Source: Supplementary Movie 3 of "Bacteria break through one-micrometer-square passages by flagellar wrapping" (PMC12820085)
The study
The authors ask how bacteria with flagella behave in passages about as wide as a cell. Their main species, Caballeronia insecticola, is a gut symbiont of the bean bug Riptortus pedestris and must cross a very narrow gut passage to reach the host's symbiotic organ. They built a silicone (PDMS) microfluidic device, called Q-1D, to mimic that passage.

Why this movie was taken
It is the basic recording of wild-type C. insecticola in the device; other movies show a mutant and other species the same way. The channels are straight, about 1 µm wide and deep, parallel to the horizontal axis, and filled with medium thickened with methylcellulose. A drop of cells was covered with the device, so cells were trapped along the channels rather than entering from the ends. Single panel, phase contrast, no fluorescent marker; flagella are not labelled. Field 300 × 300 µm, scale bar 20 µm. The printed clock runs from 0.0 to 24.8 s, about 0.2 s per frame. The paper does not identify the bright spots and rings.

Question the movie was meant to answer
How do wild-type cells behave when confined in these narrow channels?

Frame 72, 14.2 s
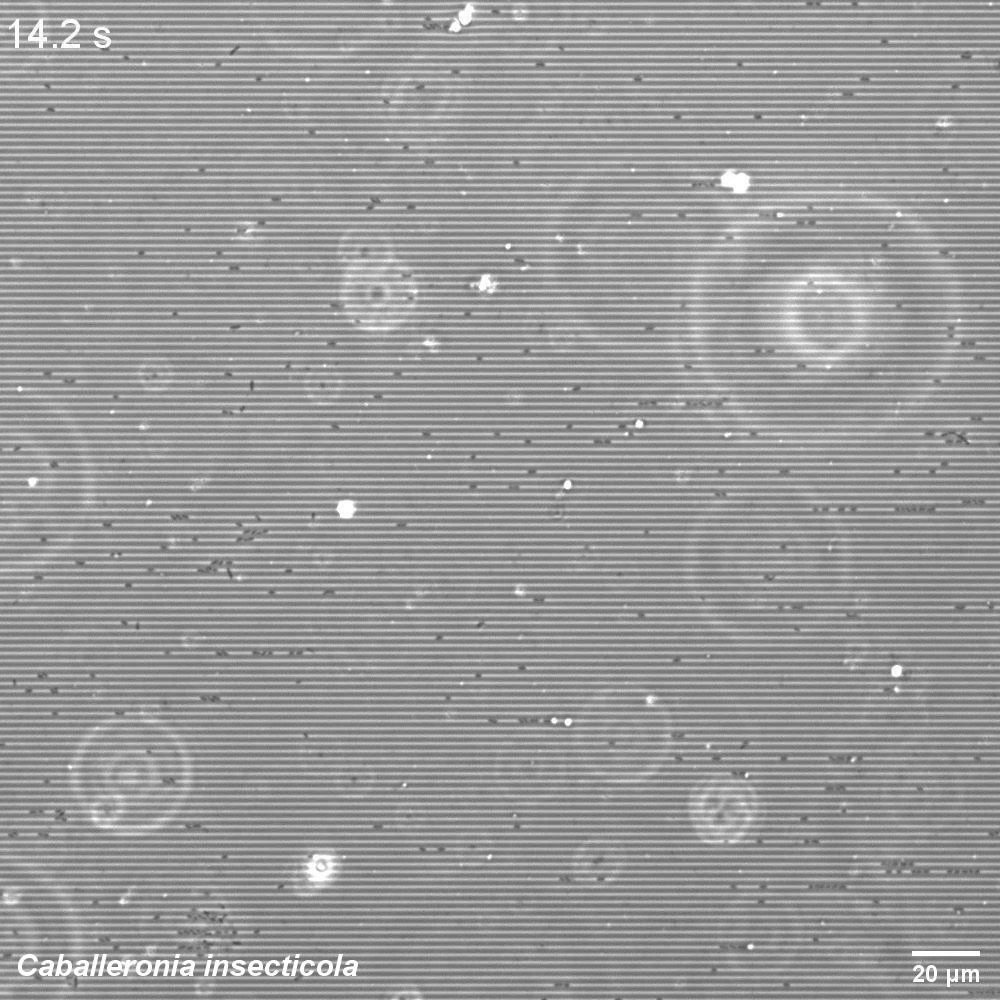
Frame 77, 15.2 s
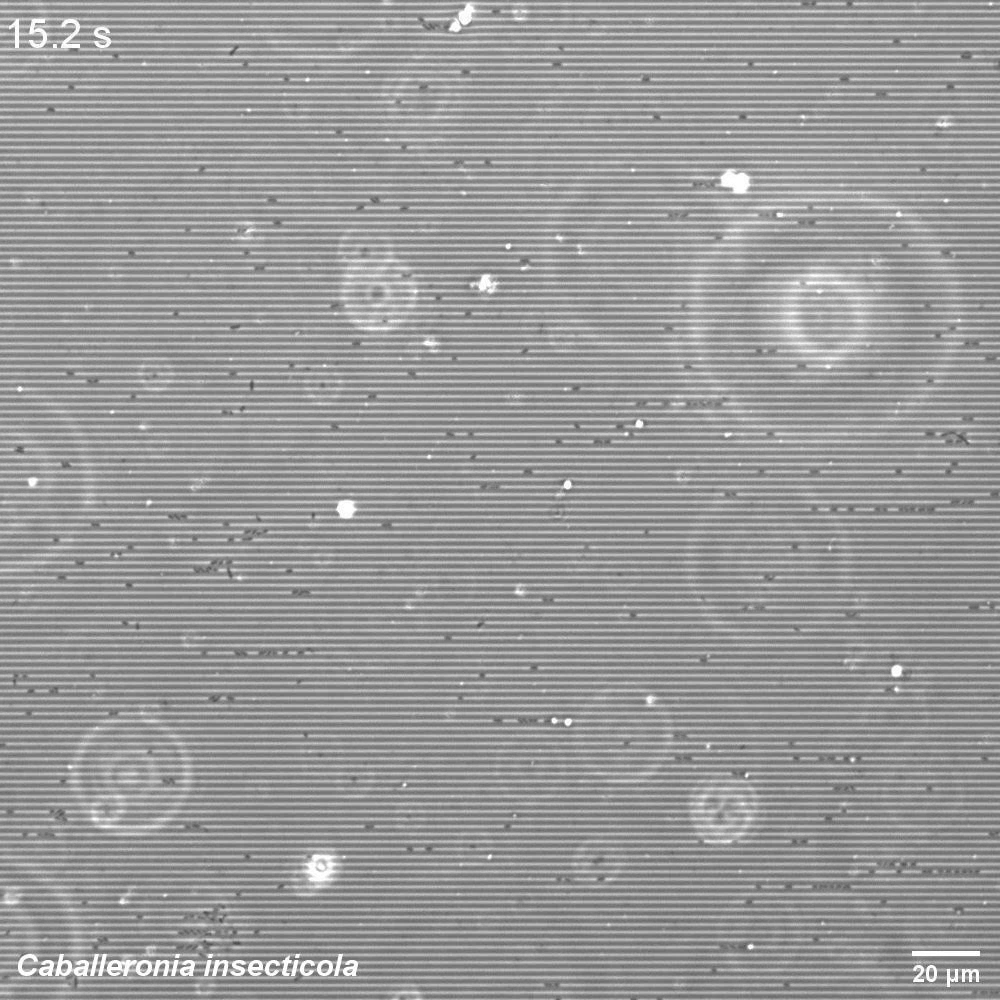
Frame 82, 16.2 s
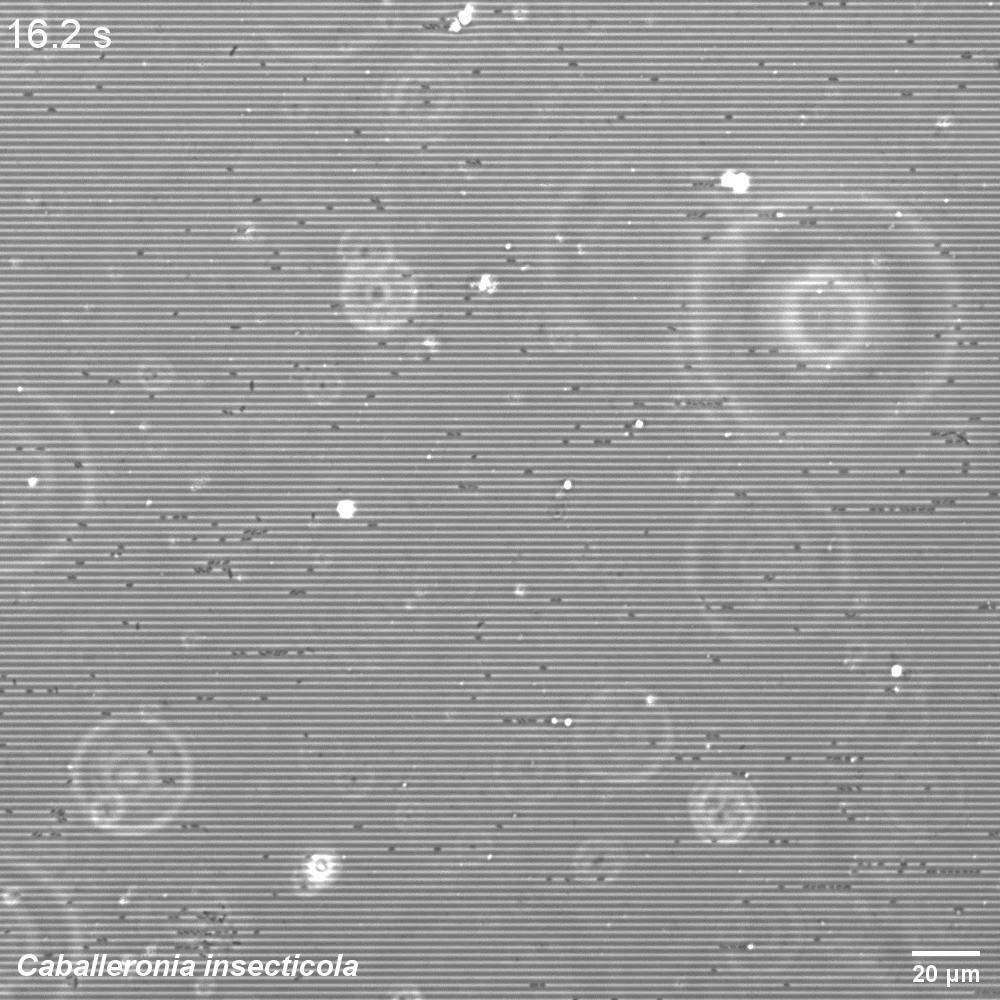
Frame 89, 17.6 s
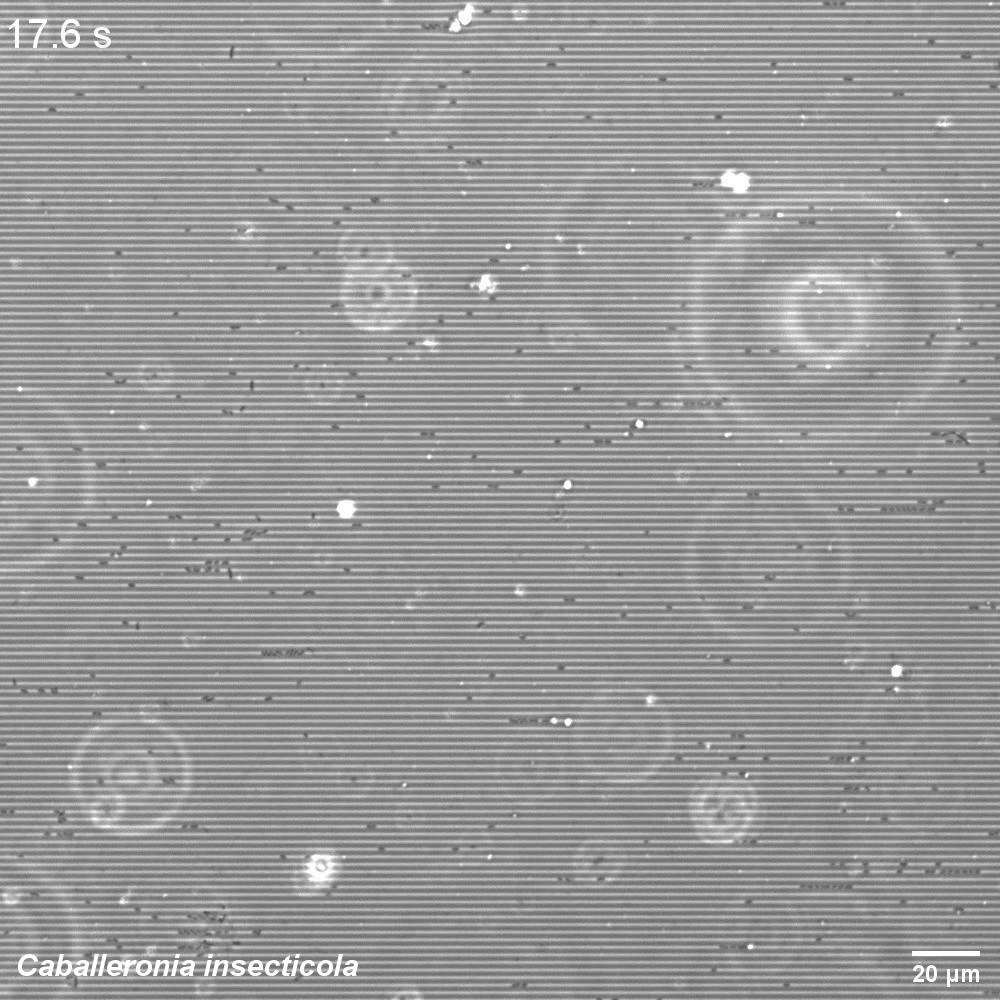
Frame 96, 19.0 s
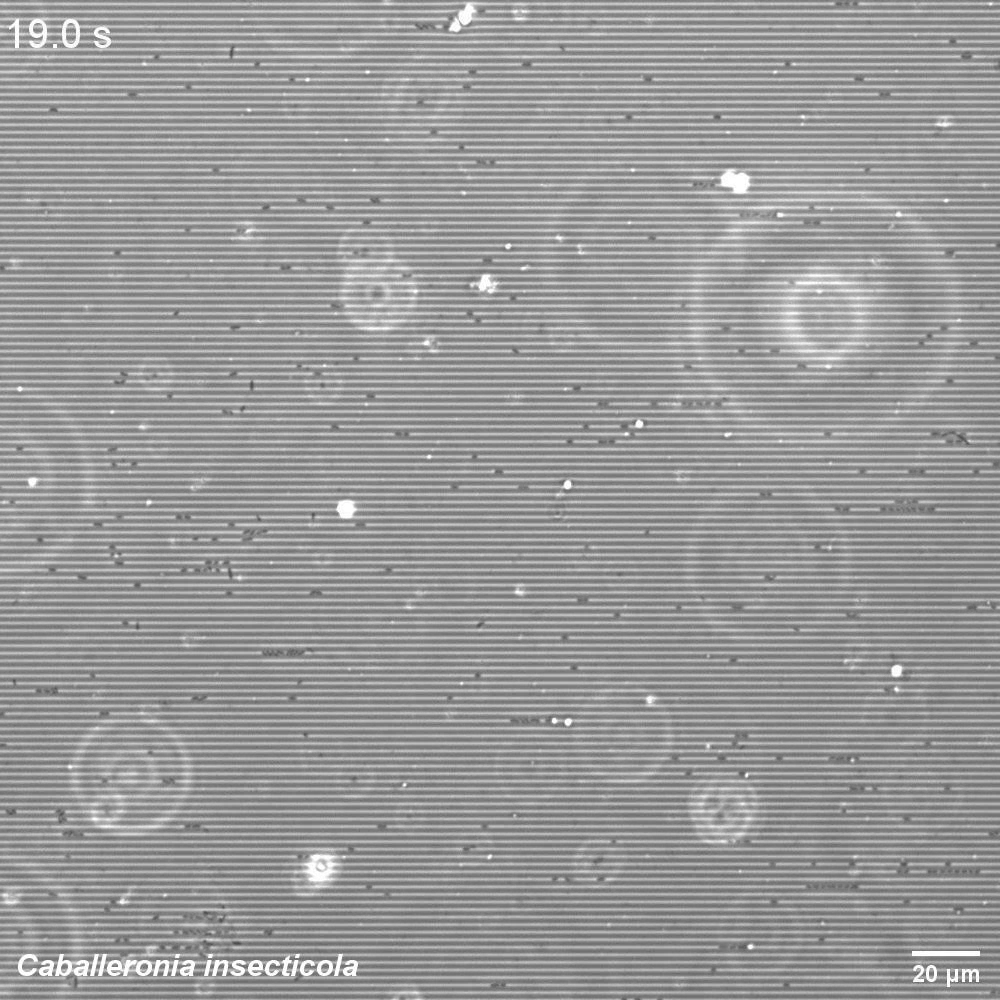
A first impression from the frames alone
Both partners of a head-on collision reverse within a short time of each other. The rods meet at about 15-16 s and by 17.6 s have gone back about 8 and 6 µm, each the way it came. Isolated cells reverse about once per 8 s, so two independent reversals this close together should be fairly uncommon, although several encounters were watched and this one was picked out. Contact, added load or flagellar interference might raise the switching probability. In other bacteria motor load is known to alter switching, but nothing here measures it.

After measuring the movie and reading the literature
Colliding bacteria: no proof that contact triggers reversal
Two bacteria that met head-on in a narrow channel first travelled together for about a second and then parted; across the movie both cells had turned back within 1.6 seconds in only 2 of 20 such meetings, about what chance predicts, though a modest or slower effect of contact cannot be excluded.

In channels one cell wide, two bacteria that meet head-on usually block each other until one turns round. Does touching make them turn?

Two decisive tests cannot be run here. Each partner's own reversal time is hidden, because a pushed cell looks like a reversing one. And the cheA mutant, the natural control, does not visibly move.

The best match to the reported encounter lies at y≈486 px. The cells meet at 15.0 s and the left one turns in the contact frame. They do not spring apart: they travel left together for about a second at 4.5-10.5 µm/s, stall, the right cell turns, and they part. By 17.6 s they are about 8 and 6 µm from the parting point, as first reported. Width and darkness show each kept its identity. The displacements are right; the picture of a joint recoil is not.

The left cell's turn needs no collision: it turned every 2.0-2.8 s before, at and after contact. Isolated cells reversed once per 4.5 s, not once per 8 s, and the paper plots shorter runs still (Fig. 2e).

The tracker found 29 head-on contacts in this movie. Both cells headed outward by 1.0 s in 0 of 22 and by 1.6 s in 2 of 20; randomly paired isolated cells would give 6.5% and 13%. In a stricter set 7 of 13 pairs were still stalled together at 1.0 s.

Some numbers point the other way. By 2.6 s the count is 6 of 19 (chance 15%, P = 0.06) and by 4.0 s 7 of 15 (chance 23%, P = 0.037), uncorrected and in the scoring that favours events. Strict counts are 4 of 11 (P = 0.065) and 4 of 10 (P = 0.23). One of the six looks like a passage or exchange; without it, 5 of 18, P = 0.13. Only a large early effect, about 37% instead of 13%, would have been found reliably.

Salmonella and V. fischeri show no clear excess, with few events. P. norimbergensis shows one in the looser count (32/89, P = 0.019), but most of the 8 fast events viewed look like cells crossing.

The likeliest reading is ordinary run-reverse behaviour, with contact holding the pair between two turns. That the motors act independently, and that the left motor reversed at contact, is inferred.

The paper reports switchbacks of single cells; I found no treatment of collisions in Figs 1-4, S3-S5 or the searched text and supplements. In E. coli, sudden load inhibits switching and jammed cells back out. A weak or delayed contact effect is not excluded.

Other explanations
1. Contact or load raises switching, perhaps after a delay. For: the contact-frame turn, 6/19 and 7/15 at the later windows, the loose P. norimbergensis excess. Against: 0/22 and 2/20 early, 4/10 against 0.25 in the strict set at 4.0 s (P = 0.23), stalls in 7/13, one of six late events not a mutual reversal. In E. coli sudden load is reported to inhibit switching (PMC8440544). About 15%. 
2. Elastic or fluid recoil. Against: about 1 s of tandem motion and a stall first, then 6-8 µm of travel; inertia is negligible at this scale (established). About 1%. 
3. Pass-through with swapped identities. Against in this event: width and darkness are kept. It fits another event in this movie (y≈698) and many in P. norimbergensis. About 1% here. 
4. The left cell was pushed at first and reversed later, before frame 84. Not excluded; the conclusion is unchanged. 
5. Selection of one striking encounter among 29 detected: part of the best explanation.

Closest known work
Nearest: PMC12820085 (source, opened): run-reverse switching in the same device; explains the event. What is left as new is only a count of head-on outcomes, which gives no early excess. 
PMC7326100 (opened): jammed E. coli escape by backing up, even without motor switching; peritrichous cells in swarms or thin layers, not pairs in a channel. 
PMC8440544 (opened): sudden load inhibits motor switching in E. coli; opposite sign to the proposal. 
PMC8092623 (opened): several species in narrow channels, U-turns and wall collisions; no head-on pairs in the passages returned. 
PMC11868832 (opened): P. aeruginosa cell-cell collision responses in pilus-driven twitching, a different machine. 
PMC10803039 (title and abstract only): M. xanthus reversal modulated by cell-cell contact, gliding and twitching.

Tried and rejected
Immediate mutual bounce in P. norimbergensis: 20 fast events, 8 viewed, mostly straight X-shaped crossings; 12 not viewed. ΔcheA as no-switch control: no movement detected, no encounters. The first tracker failed on the tilted channels of other movies and was replaced by a deskewed one. The a check windows favour events over censored cases; strict counts are in a check. One of the six late events rejected on viewing as passage or exchange.

